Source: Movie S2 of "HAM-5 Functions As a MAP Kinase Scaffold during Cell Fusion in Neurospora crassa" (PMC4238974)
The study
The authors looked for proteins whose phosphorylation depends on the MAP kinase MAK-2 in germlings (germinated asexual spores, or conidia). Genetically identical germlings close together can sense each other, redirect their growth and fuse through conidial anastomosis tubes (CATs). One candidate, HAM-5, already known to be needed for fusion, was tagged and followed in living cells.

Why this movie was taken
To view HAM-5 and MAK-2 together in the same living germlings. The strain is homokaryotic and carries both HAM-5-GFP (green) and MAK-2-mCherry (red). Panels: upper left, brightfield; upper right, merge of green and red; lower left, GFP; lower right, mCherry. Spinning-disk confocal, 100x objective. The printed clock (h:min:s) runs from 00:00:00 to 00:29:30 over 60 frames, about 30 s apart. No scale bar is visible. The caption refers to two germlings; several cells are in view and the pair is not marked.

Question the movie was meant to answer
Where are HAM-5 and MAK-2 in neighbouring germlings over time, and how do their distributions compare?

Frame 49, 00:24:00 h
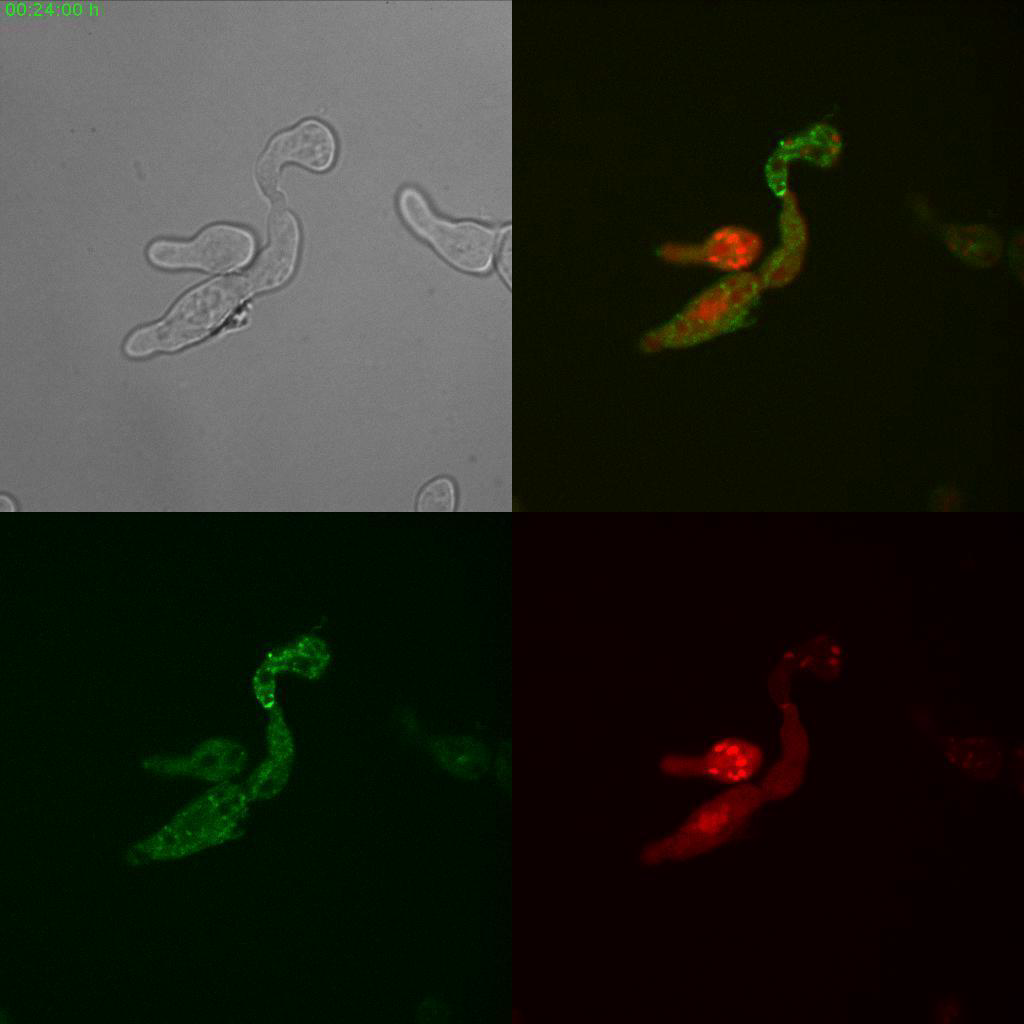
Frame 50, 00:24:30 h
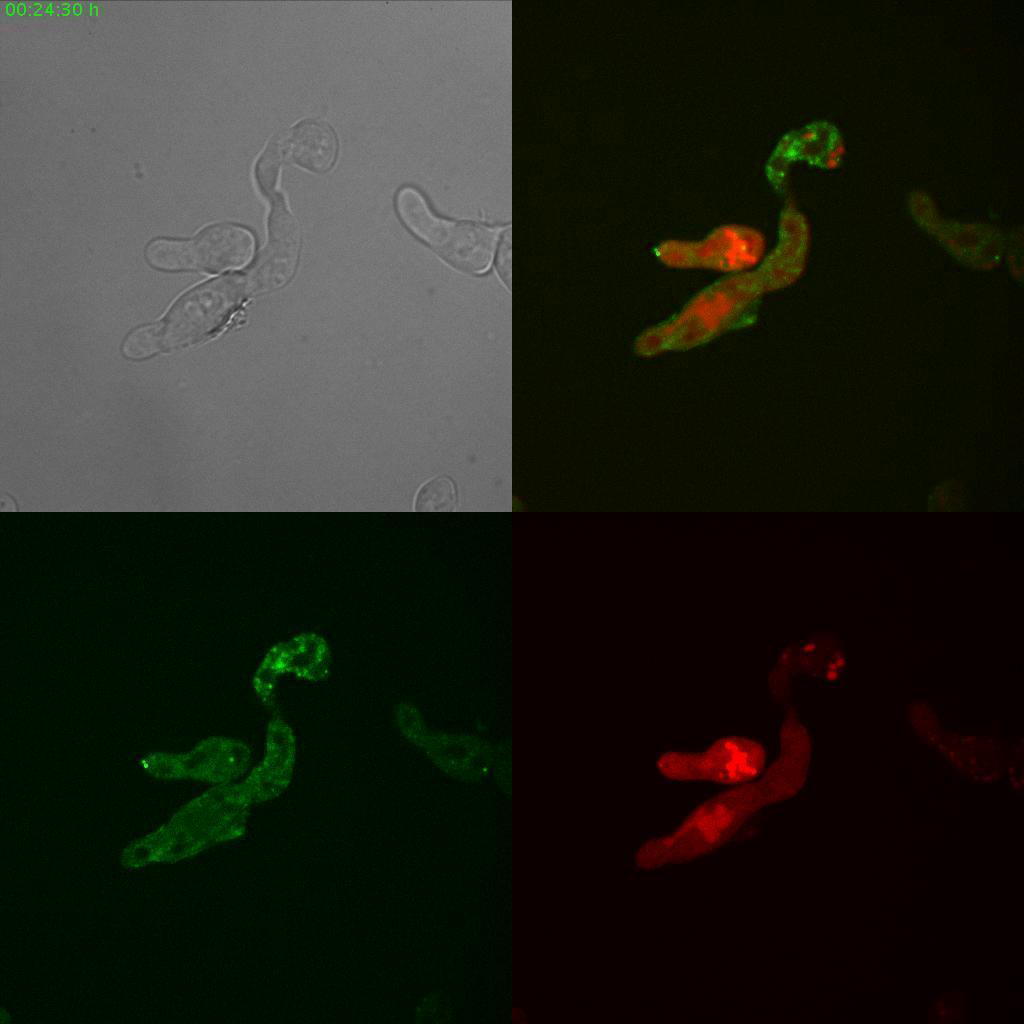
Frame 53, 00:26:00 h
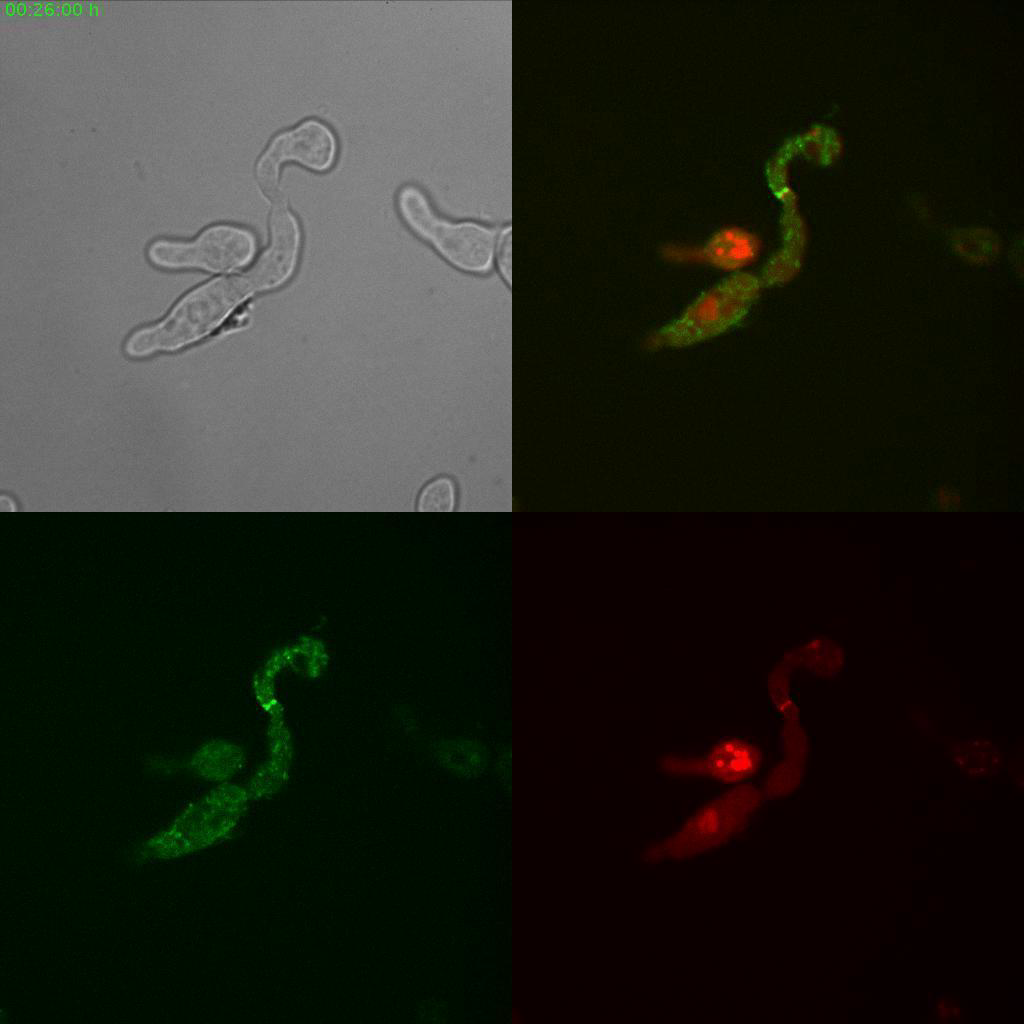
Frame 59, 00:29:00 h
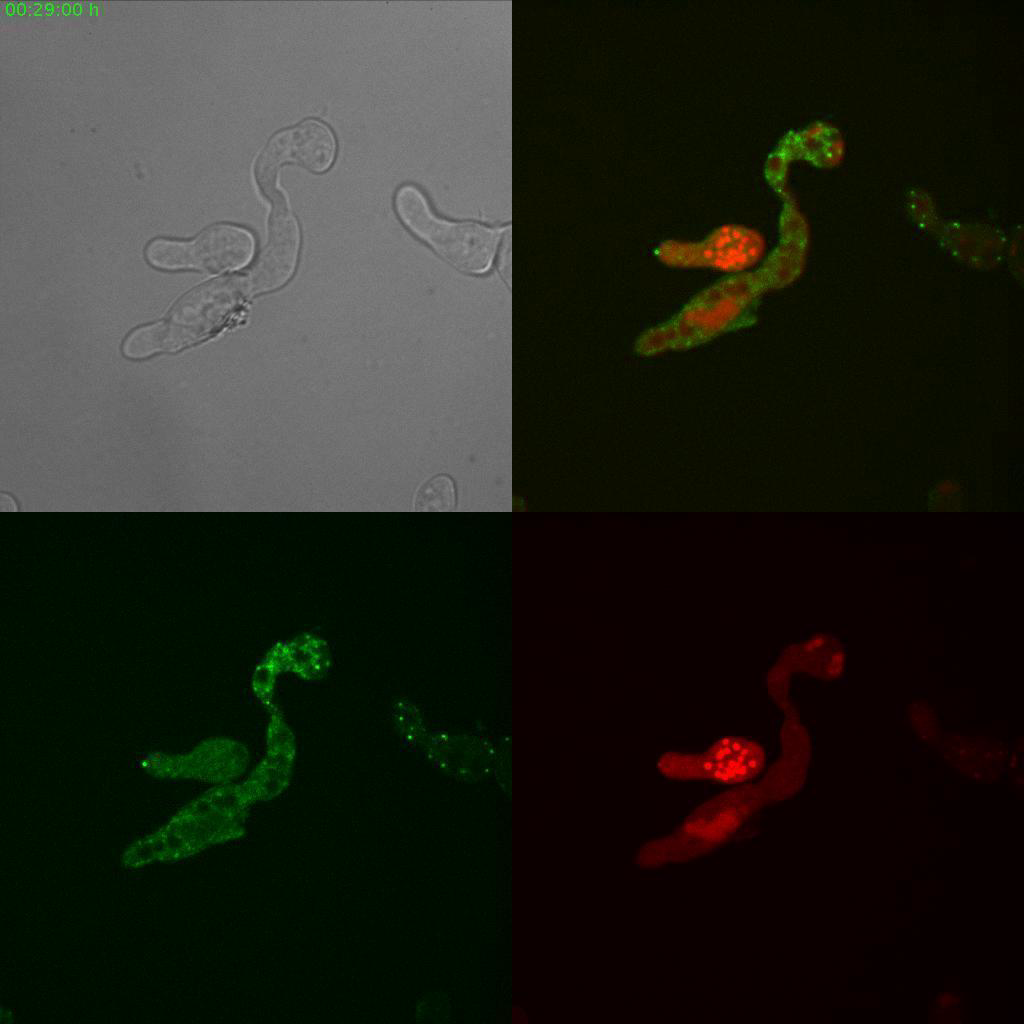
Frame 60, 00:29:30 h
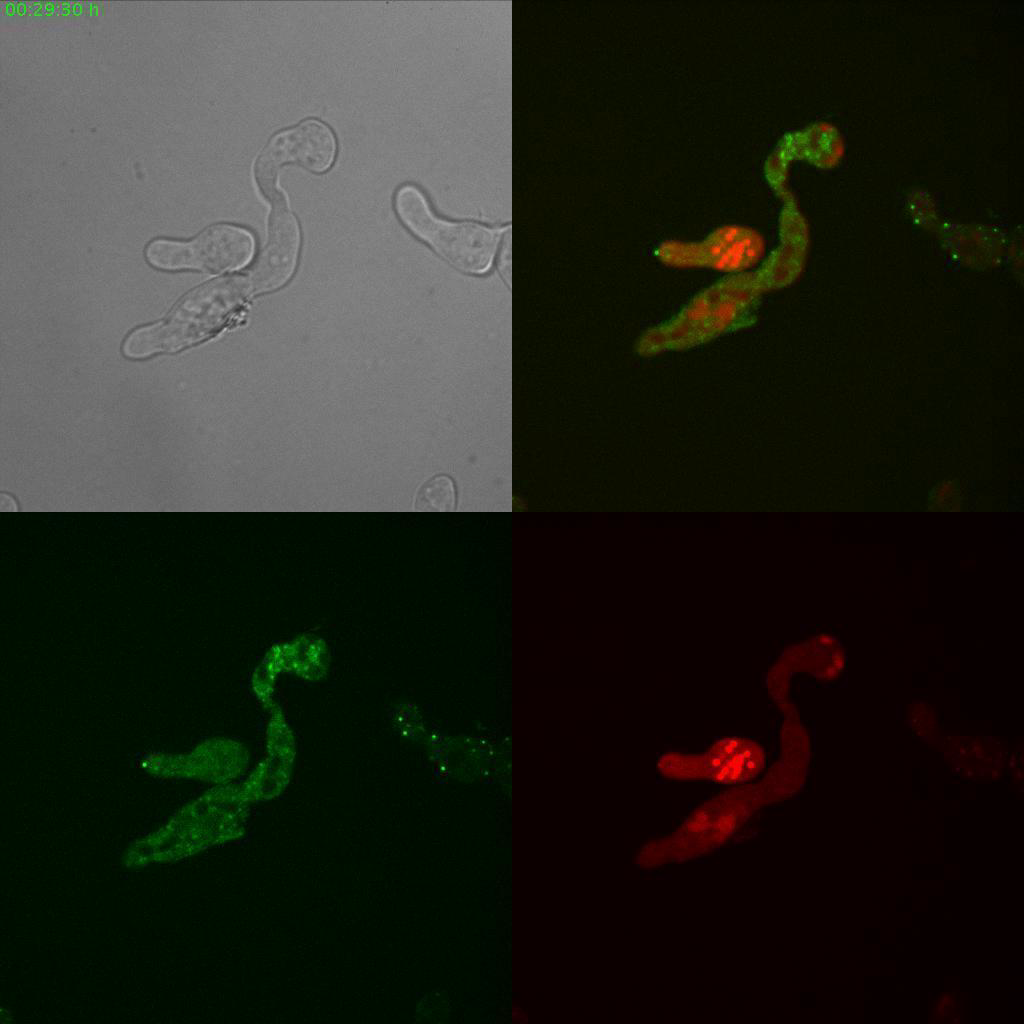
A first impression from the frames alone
After cytoplasm begins to mix, the large germling enters its HAM-5 phase on schedule while the upper one stays assembled. Seen: MAK-2-mCherry begins to even out at about 25:00. The large cell gains bright HAM-5 puncta at 26:30-27:30, about 8 minutes after its previous onset at 18:30. The upper cell keeps its puncta, unlike at earlier handovers, where overlap was brief. Inference: each cell's timer may run on for a while after fusion, while the signal that switches the partner off is lost or averaged. Synchronous oscillation after fusion has been reported, so this could be the transition from antiphase to shared phase.

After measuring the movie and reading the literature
Fused fungal cells may briefly share one phase
In one pair of fungal cells that had been taking turns to gather a signalling protein into bright dots, one cell started a weaker, slightly early turn just after their cytoplasms joined, while the other may have kept its dots, which could be the start of the shared rhythm already known from fused Neurospora cells.

The claim needs a test that this movie cannot give: relative phase over several cycles after fusion. Fewer than five minutes remain after the pore opens. A second test, whether the upper cell really keeps its puncta, was run and came out mixed.

Before they fuse, Neurospora germlings take turns gathering HAM-5 into puncta and at the tip. In this one pair, cytoplasmic mixing is clear. The upper-to-lower MAK-2-mCherry ratio stays near 0.37 until frame 50, then climbs to about 0.93, with a fitted start at 24.6 min.

The large cell then begins a HAM-5 phase at frames 53-54. Strong spots average 3.2 per frame against 0.4-0.8 in its off windows, but 3.6-6.0 in its three earlier phases; brightness thresholds agree that it is on and weaker. It is clear for about 1.5 minutes, and starts about 7 rather than 8 minutes after the last onset. The focal plane is steady at frames 52-58, so refocusing did not create it. "Bright" and "on schedule" are therefore overstated.

The upper cell is less certain. By contrast with its surroundings it keeps more spots than at any of three stage-matched earlier handovers (7.6 against 3.0, 3.2, 5.0). By absolute brightness it does not (3.2 against 5.0, 3.0, 4.0), and its own background had dimmed. Overlap had also occurred at frames 40-43.

Other movies help only in part. In S5 hyphae the partners are anticorrelated before fusion (-0.77) and in phase later (+0.91, then +0.81), but the first turn after fusion still alternates, which speaks against immediate sharing. In S3 germlings both cells carry puncta just after mixing and both lose them, but the partner was too dim beforehand for a fair count. S1 turns positive late without a mixing marker.

Seen: mixing, and one weak, early assembly in the large cell. Probable but unproven: the first step of the change to a shared phase. Untested: any timer, lost signal or other cause.

The general change is in print. The source paper plots it for HAM-5 in hyphae (Fig. 7C, Fig. S6B), and Fig. 3A shows germlings only before fusion. PMC13075794 reports anti-phase to synchronous oscillation after merger in germlings with EOP-1. What remains is one pair's first half-cycle, which needs more pairs, z-stacks and longer recording.

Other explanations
1. One more ordinary alternating turn completes after fusion, with the upper puncta largely dispersing as usual, about 25%. For: absolute counts (3.2 against 3.0-5.0) and S5's first turn. Against: relative contrast is the highest of 4 handovers, and the large phase is unusually weak and short.
2. Own timer runs on while the partner's switch-off signal is lost or averaged (first reader), about 15%. For: onset near 8 min. Against: early and about half strength; no next cycle, no perturbation, so not separable from the best explanation.
3. Chance variation or counting noise in one handover, about 8%. For: n=1, upper GFP texture around vacuoles. Against: the large-cell excess over off windows holds at every strict threshold.
4. Focus change, about 2% for the large-cell onset (52-58 is one plane); it remains a concern for the upper cell, whose single plane may miss puncta.
5. Transport of puncta through the pore: not excluded; spots at 54-56 lie far from the pore within one or two frames, but 30-s sampling cannot track them.

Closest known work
Nearest: PMC13075794 (EOP-1, PLoS Genet 2026; opened). N. crassa germlings move from anti-phase before fusion to synchronous oscillation after cell merger (GFP-EOP-1, n=9), and single germlings have an autonomous EOP-1 rhythm. Same: organism, cell type, phase change. Differs: a SO partner rather than HAM-5, scored at new growing tips.
PMC4238974 (source, opened): same proteins, same phase change, in hyphae.
PMC10522335 (Arthrobotrys flagrans; opened, matched passages): oscillation in single hyphae and entrainment to anti-phase before fusion; another species.
PMC4239118 (companion HAM-5 paper; opened): no match for post-fusion terms.
Left as new: at most how HAM-5 behaves in the first half-cycle after pore opening in one germling pair.

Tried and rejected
Focus as the cause of the large-cell onset: rejected. Duplicate frames: none. Pooled comparison of upper spots (7.6 against 3.4, p=0.003): demoted, because stage-matching raises one earlier handover to 5.0 and absolute thresholds remove the difference. Upper/tube GFP ratio as a test of upper disassembly (1.51 large-on, 1.10 upper-on, 1.02 at 54-58): ambiguous, since mixing also pulls it toward 1. HAM-5-GFP failing to equilibrate at frames 59-60 (ratio 1.38): dropped, depends on plane and phase. First S5 receptive mask caught a sliver; redone in a check. Checks returned no output; rerun as 35-36 and 42.

